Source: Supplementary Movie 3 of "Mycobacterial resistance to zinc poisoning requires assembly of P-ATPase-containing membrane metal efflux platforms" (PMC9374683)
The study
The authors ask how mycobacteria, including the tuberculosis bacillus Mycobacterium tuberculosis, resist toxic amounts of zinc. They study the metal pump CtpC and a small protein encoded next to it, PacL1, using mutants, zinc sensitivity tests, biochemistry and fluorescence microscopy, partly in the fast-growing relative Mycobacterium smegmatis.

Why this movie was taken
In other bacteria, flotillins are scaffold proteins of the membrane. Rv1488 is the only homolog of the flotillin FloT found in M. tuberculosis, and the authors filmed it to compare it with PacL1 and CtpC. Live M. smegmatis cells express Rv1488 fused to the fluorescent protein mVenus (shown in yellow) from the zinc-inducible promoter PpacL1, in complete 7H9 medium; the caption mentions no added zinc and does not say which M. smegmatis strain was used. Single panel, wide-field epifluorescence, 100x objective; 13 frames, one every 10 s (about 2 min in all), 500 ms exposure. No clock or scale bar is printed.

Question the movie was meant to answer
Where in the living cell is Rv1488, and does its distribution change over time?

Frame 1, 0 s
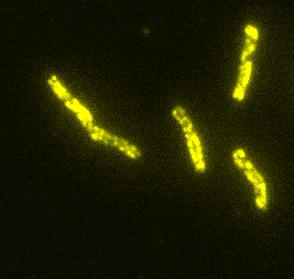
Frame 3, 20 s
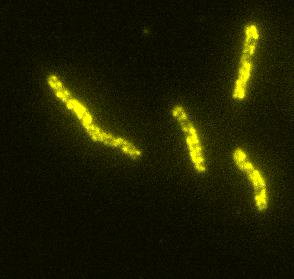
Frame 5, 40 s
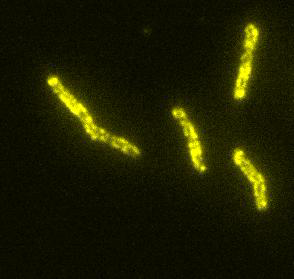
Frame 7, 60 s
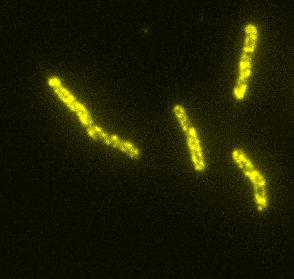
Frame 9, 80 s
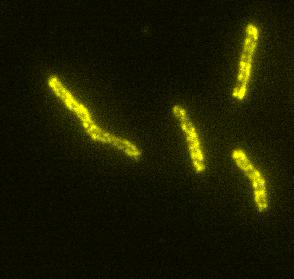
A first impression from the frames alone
A sharp Rv1488 boundary keeps returning to one mid-cell site while the patches around it reshuffle. In nearly every frame the fuller lower half of the upper cell starts at about the same place. The edge changes form: a crosswise band with a dim gap at 60 s, a straight crosswise edge at 80 s, a notched edge at 100 s, and a sharp step again at 120 s. Patches almost bridge it at 70 s and 110 s without erasing it. Slow diffusion preserves broad gradients, but it does not easily restore a sharp edge at a fixed site after bridging. A closed or forming septum, or a membrane region that excludes flotillin patches before any constriction is visible, would explain it (inference). Blur from the two membranes overlapping could also produce apparent bridging over a closed septum.

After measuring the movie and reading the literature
Bacterial protein patches stop at mid-cell line
In one of four filmed mycobacteria, shifting patches of a flotillin-like membrane protein keep ending at the same sharp mid-cell line for two minutes; an unseen division wall is the likeliest but untested reason.

What cannot be settled comes first: nothing in this movie images a septum, and no bleaching tests whether protein crosses mid-cell. The cause is therefore inferred.

What is seen is real, in one of four cells. In the upper cell, Rv1488 patches rearrange almost completely between frames (lag-1 correlation 0.11), yet the fuller lower half keeps starting at one line. Averaging should smear moving patches into a smooth rod. Instead it leaves a crosswise step at 0.51 of the length, 40% of mean intensity high and narrower than the fitted poles. No randomised pattern of 4000 was as steep, and 10 of 13 frames place their strongest edge within 1.5 px of one spot, against a null median of 4. First and second halves agree within 0.3 px. The step weakens at 70 and 110 s and returns. The steepness test weakens if patches are assumed far more persistent than measured (p about 0.04-0.07). Video compression is visible and the edge lies near a block line, but it is steepest off that line.

The other three cells fail the recurrence test. Weaker fixed mid-zone dips occur in three of four Rv1488 cells and both CtpC cells, whereas both PacL1 cells have a mid-cell peak with weaker dips beside it. Mid-cell structure is thus not peculiar to Rv1488, which suggests the division site (inference), but the proteins do not behave alike.

A flat septum is the likeliest cause (about 60%). M. smegmatis places septa at mid-cell (PMC3438161) and is septate before snapping in milliseconds (PMC4999543), so an unconstricted, divided rod is ordinary. At the mobility of B. subtilis FloT (PMC4928834) an unguarded edge would spread about 10 px during the movie (my estimate). Against it, the dim band is broad and one-sided, the signal is displaced sideways nearby, and the two halves fluctuate in opposition (r=-0.60), as open simulated cells do in 90-100% of runs and walled ones in about half. A patch-poor zone in a continuous membrane, or a fixed bend, remains possible.

The paper reports only dynamic patches; Fig. 3g-h, Supplementary Fig. 5 and the review file show no such boundary. New here is one cell's fixed edge for this protein, probably an ordinary sign of septation. A membrane dye, a cell-wall label and bleaching of one half would decide.

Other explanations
(a) Patch-poor membrane zone or division ring with the membrane still continuous, about 17%. For: broad dim band, anticorrelated halves, near-bridging at 70 and 110 s. Against: one-sided; needs a property not shown by any control. (b) Fixed geometry (bend, notch, tilt out of focus), about 13%. For: signal centroid shifts 0.6 px sideways at S=40, with similar shifts in other cells. Against: width unchanged, step too sharp for tilt. (c) Chance or slow patches, about 7%. For: p rises to 0.04-0.07 if persistence were 0.85. Against: measured lag-1 correlation 0.11, 0 of 4000 and 0 of 2000. (d) Camera or codec artefact, about 3%: edge close to a block line and along pixel rows, but steepest off that line.

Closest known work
Nearest: PMC3438161 (opened, passages): the new M. smegmatis septum is placed accurately at mid-cell, shown with fluorescent PBP1a. Same: organism and site. Differs: another protein, no test of confinement. PMC4999543 (opened, passages): M. smegmatis separates in about 10-20 ms after septation; explains an unconstricted partition; no flotillin. PMC4928834 (opened, passages): B. subtilis FloT diffusion, and FloT with FtsH often at a division site; no fixed edge in the passages read. PMC7864634 and PMC12272876 (abstracts only): lateral membrane domains in M. smegmatis. A search for Rv1488 found no work on its dynamics. Left as new: only that Rv1488 patches, in one cell, respect a fixed sharp mid-cell edge.

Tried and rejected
Generalising the sharp edge: fails in 3 of 4 cells. Cumulative-fraction variance as barrier detector: no minimum at the edge, a nearby maximum instead. Half-total correlation: undecided by simulation. Higher assumed persistence: weakens the steepness test. Codec blocking: present but insufficient; one sub-test (longer interior segments) returned no usable segments and was dropped. Constriction: none.

